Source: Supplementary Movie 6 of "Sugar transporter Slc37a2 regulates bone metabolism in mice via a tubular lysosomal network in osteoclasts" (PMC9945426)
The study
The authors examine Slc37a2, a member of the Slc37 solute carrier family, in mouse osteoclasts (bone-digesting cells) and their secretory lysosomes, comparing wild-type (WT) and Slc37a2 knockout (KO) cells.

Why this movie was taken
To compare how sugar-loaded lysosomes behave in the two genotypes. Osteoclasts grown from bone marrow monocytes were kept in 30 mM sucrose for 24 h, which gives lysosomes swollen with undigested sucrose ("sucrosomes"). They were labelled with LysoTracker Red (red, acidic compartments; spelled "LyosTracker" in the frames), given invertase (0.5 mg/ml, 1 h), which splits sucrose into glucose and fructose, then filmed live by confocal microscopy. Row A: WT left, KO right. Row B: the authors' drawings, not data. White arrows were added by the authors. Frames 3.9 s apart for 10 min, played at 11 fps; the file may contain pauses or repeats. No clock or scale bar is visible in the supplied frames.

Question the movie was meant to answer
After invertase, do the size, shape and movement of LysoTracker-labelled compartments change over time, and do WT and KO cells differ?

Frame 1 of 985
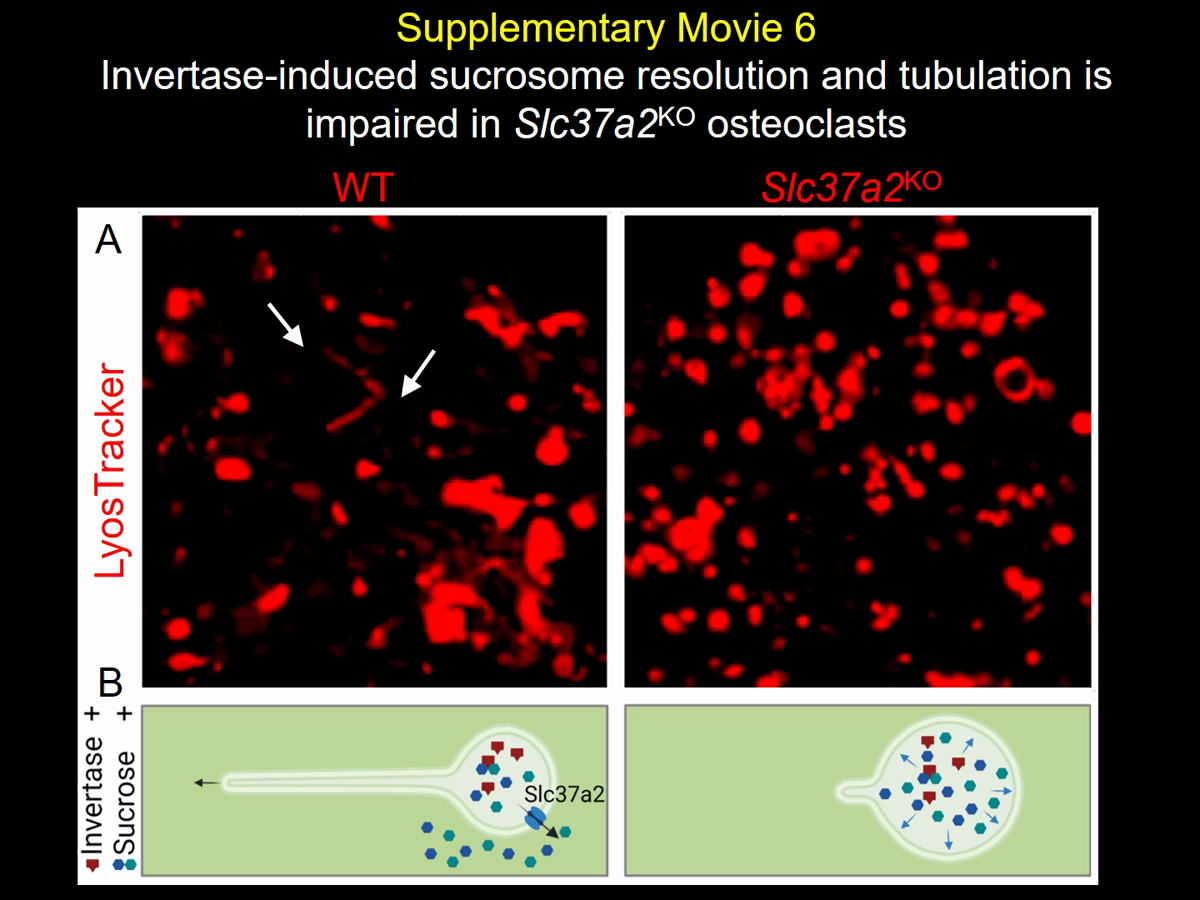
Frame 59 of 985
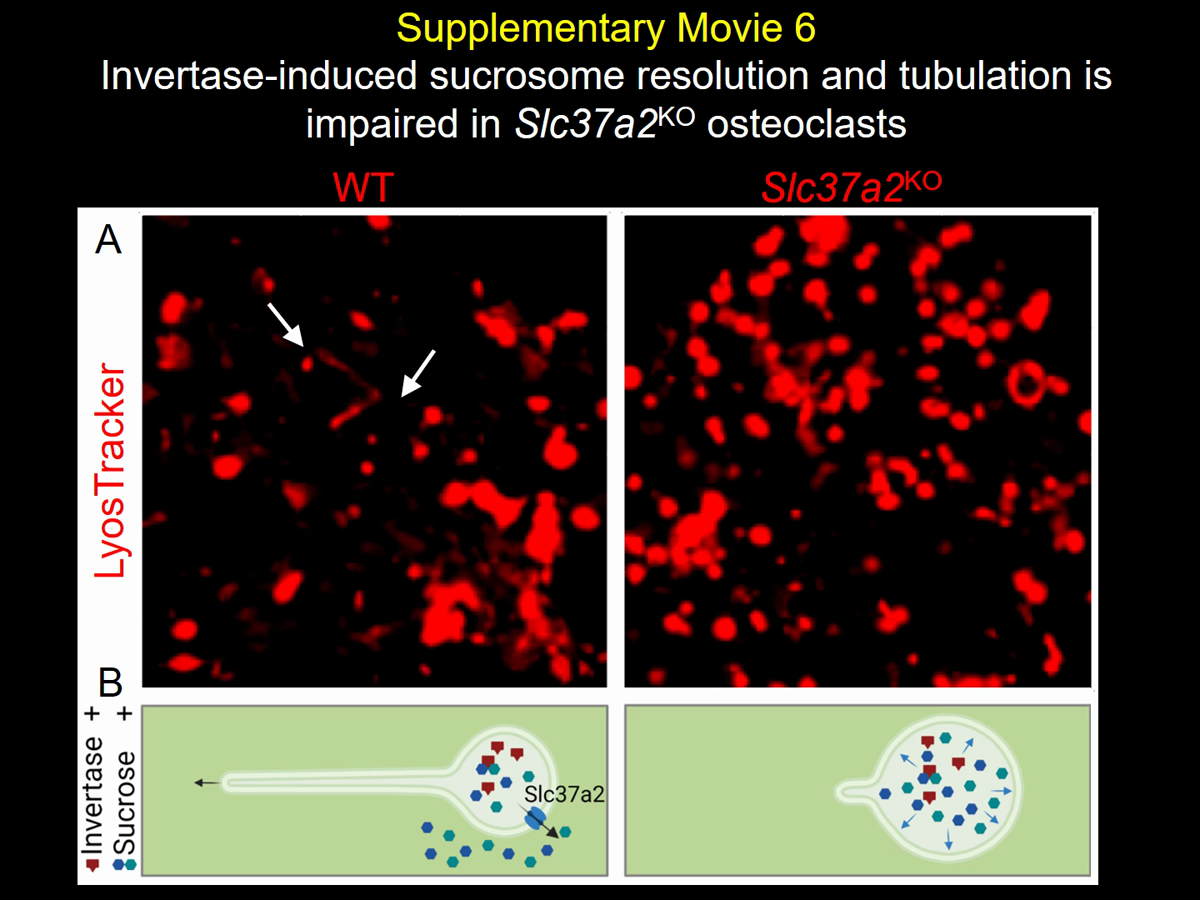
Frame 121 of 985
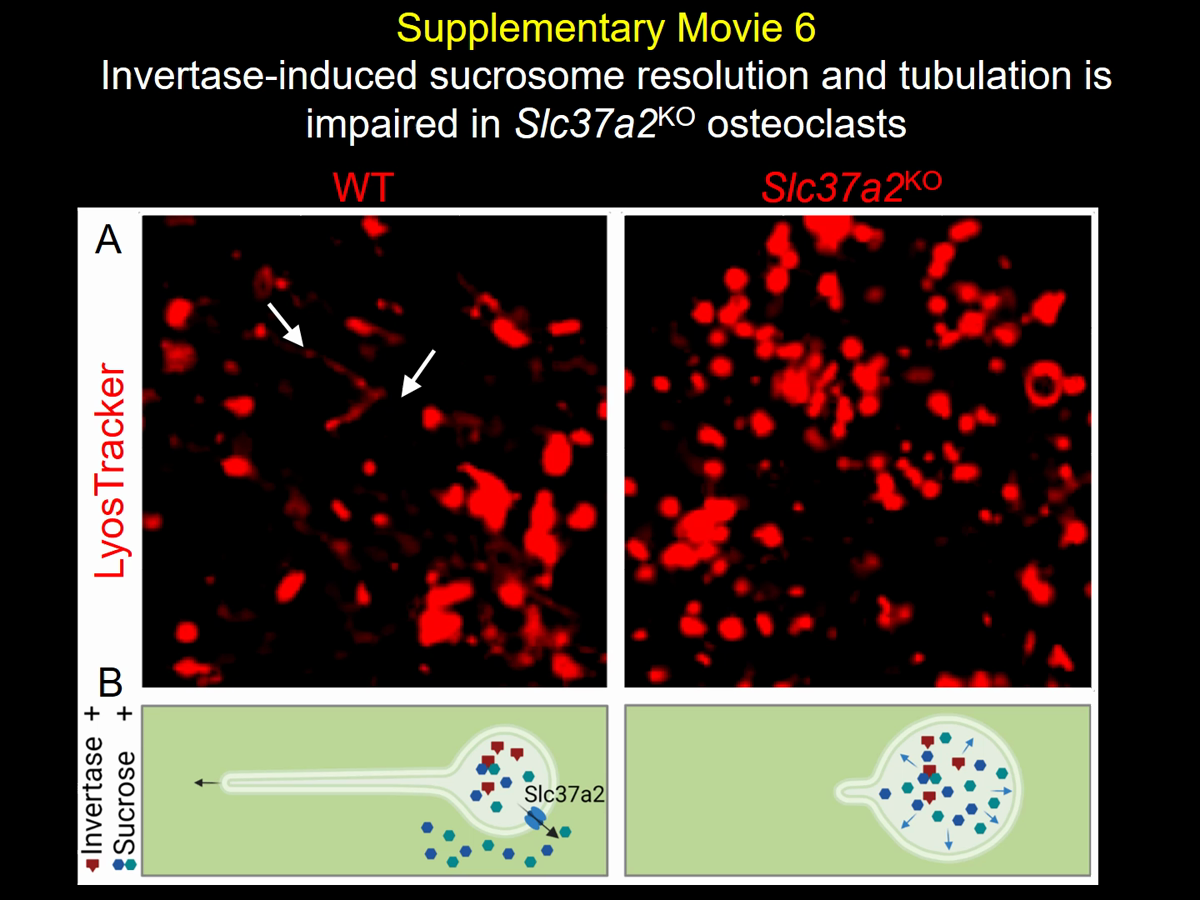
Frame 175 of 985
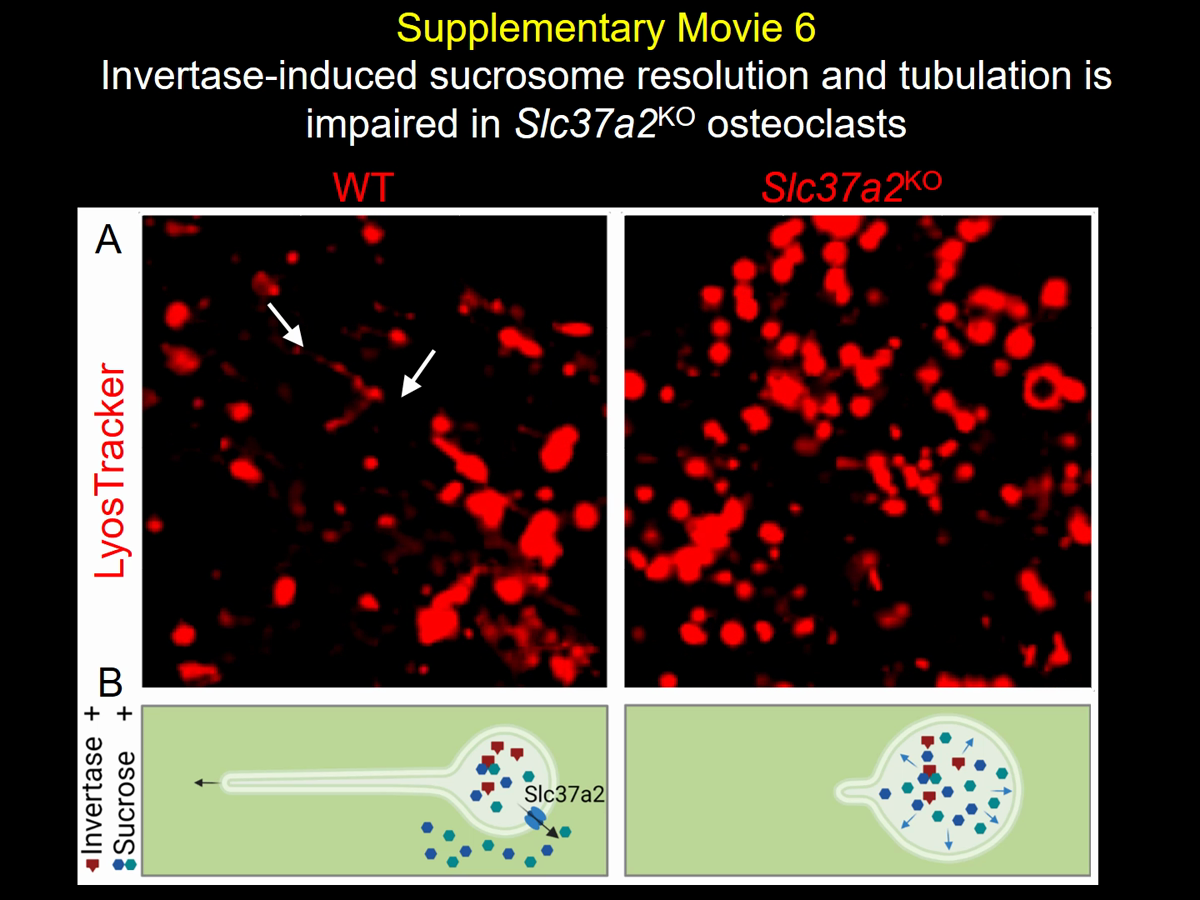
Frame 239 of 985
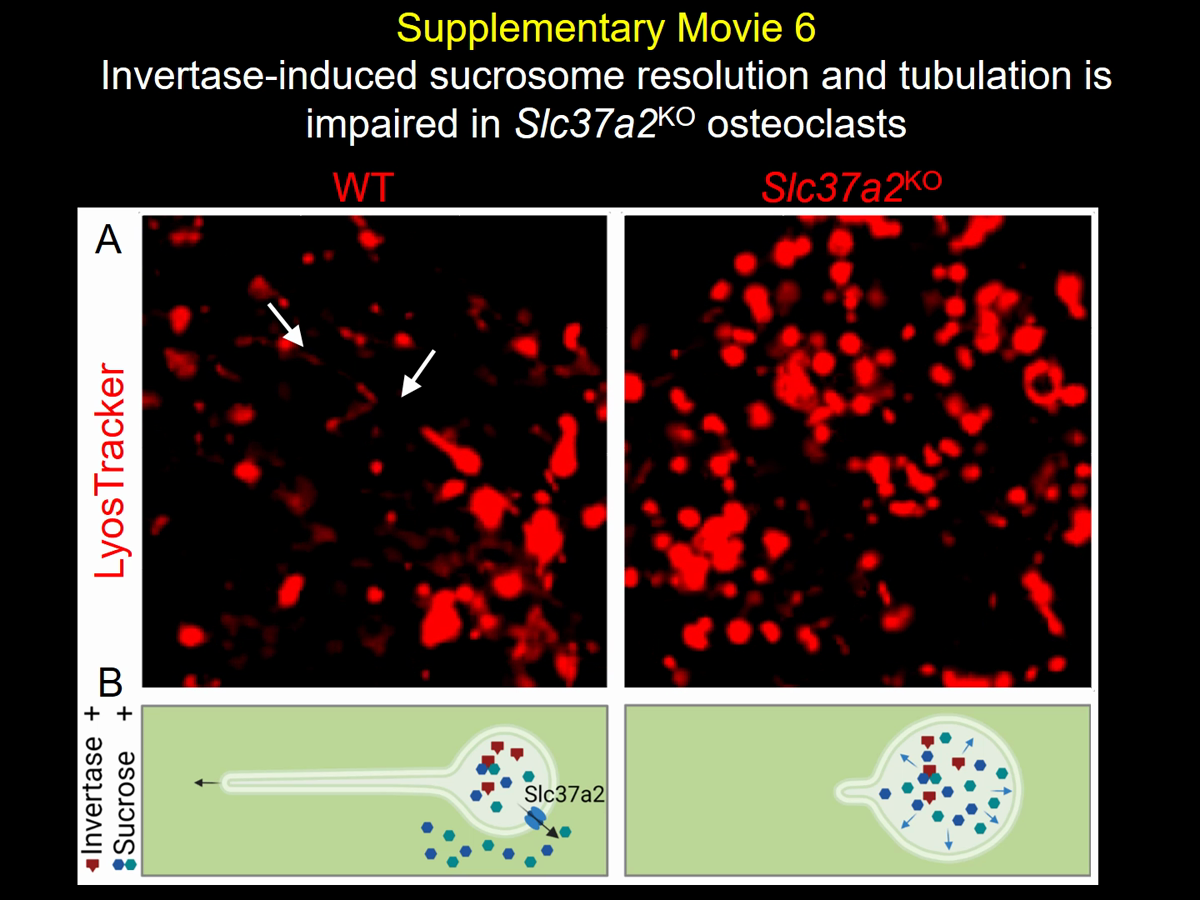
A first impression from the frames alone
Visible tubules may depend on how crowded or thin the cell region is, as well as on genotype. The clearest WT tubules lie in a sparsely populated part of the cell, while the crowded WT region stays lumpy and bright, much like KO. The thin KO profiles also tend to appear at the sparse edge (string near 338-366, faint strand near 422, rod near 703-787). Thin, dim tubes are easier to see in flat, empty cytoplasm, and lysosomes there may also have freer microtubule tracks. With one field per genotype, local architecture could account for part of the apparent defect.

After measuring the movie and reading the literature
Crowding hides tubules; its share remains unresolved
Thin lysosome tubules are harder to detect in crowded areas of this movie, and the knockout field is more crowded; in sparse areas only the normal cell had tubules by eye, but automatic measurements did not clearly confirm that difference.

Three things come first. The test that would decide this, matched sparse and crowded regions in many wild-type and knockout cells with a membrane marker, cannot be run: there is one field per genotype. An automatic shape score did not separate the genotypes in sparse ground (thin profiles 23 of 26 wild type, 7 of 9 knockout). And tracks per sparse area were nearly equal (26 wild type; 9 knockout, about 11 expected).

When sugar-swollen lysosomes are emptied, they should shrink and pull out thin tubes. The first reader asked whether wild-type tubes are merely easier to see in an open part of the cell.

The visibility concern is right for these two fields. Sparse ground is 69% of scored wild-type area and 28% of knockout area, and the knockout has about twice as many thick bodies per frame. Dim artificial tubes planted in real frames were recovered about three times in four in the emptiest ground, but at 8-43% in the two most crowded classes, in both genotypes. The display clips most pixels to black; stretching it reveals a dim network in and around the crowded wild-type corner, so that corner is not simply like the knockout.

Whether crowding explains part of the genotype difference is unresolved. By eye, from shuffled crops, sparse detections were smooth tubes in 14 of 14 sampled wild-type tracks and 0 of 9 knockout tracks; dense ones in 3 of 14 and 2 of 14. But the 26 wild-type sparse tracks lie at 11 sites, 9 of them around the arrowed tubule, and the 9 knockout tracks at 6 sites. The two- to threefold higher sparse detection rate largely reflects persistent wild-type tubes. Whole-field raw counts were equal, 3.97 and 4.18 per frame, with vesicle chains included. The reader's refuting condition is therefore met by eye, not by measurement. The paper's plot, about 15 against 3 tubules per cell in ten cells each, favours a real difference, though passages read do not say how crowded regions were scored.

Untested: thickness, focus, distance from nucleus or edge, microtubule tracks, and whether crowding is itself caused by the knockout. If it is, matching density would hide true effect.

Three of three other movies opened agree by eye that tubes are clearest in open zones, but the membrane label shows tubes in dense areas too; none has knockout cells or invertase.

The assay is established; I found no paper measuring crowding against tubule count. This is an ordinary imaging caution, shown in one pair of fields.

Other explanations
A. Local architecture alone makes the apparent defect in this movie: for, 69% v 28% sparse ground, near-equal sparse track rates and thin fractions; against, eye classing 14/14 v 0/9 and Fig. 9e. About 15%.
B. Display clipping alone: for, most pixels at black level; against, KO stays mostly round when stretched while WT gains tubes. Contributes; alone under 5%.
C. Crowding physically blocks tubule growth or tracks: not separable from hidden tubules. About 10% as an added effect.
D. Crowding is downstream of the knockout (swollen lysosomes fill space): plausible from Fig. 9b,c; untested, about 50%. Then matching for density would remove part of a true effect.
E. Sparse KO ground is not comparable cytoplasm (outside cell, over nucleus, out of focus): not testable without markers; about 20% that it matters.

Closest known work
Nearest opened: PMC9945426 (source): same movie, reports the genotype defect per cell; differs in having no stratification by density. PMC5026700 (opened, passages): same sucrose/invertase assay in NRK cells with extensive tubules; no knockout or density analysis in passages read. PMC11151095 (opened, passages): same assay, V-ATPase in tubules, clustered tethered sucrosomes; no crowding-versus-tubule measure in passages read. PMC3240744 (abstract only): Arl8/SKIP move lysosomes outward; bears on position only. Searches for crowding dependence found no direct match. What is left as new is only a measured detection loss with crowding in this one pair of fields.

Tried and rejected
A branch-splitting skeleton broke known WT tubes and traced touching vesicles. A 40-px line filter fired on vesicle pairs. One full run printed no results; repeated on 34 frames per genotype with implants. Raw counts rejected as tubule counts because vesicle chains are included. The width/smoothness score was added as a non-eye check; it failed to separate genotypes in sparse ground and is also weak, since it penalises WT tubes that taper, bend or carry a bulb. My earlier reading that sparse KO plainly lacks tubules was narrowed because of it. Absolute time not used.

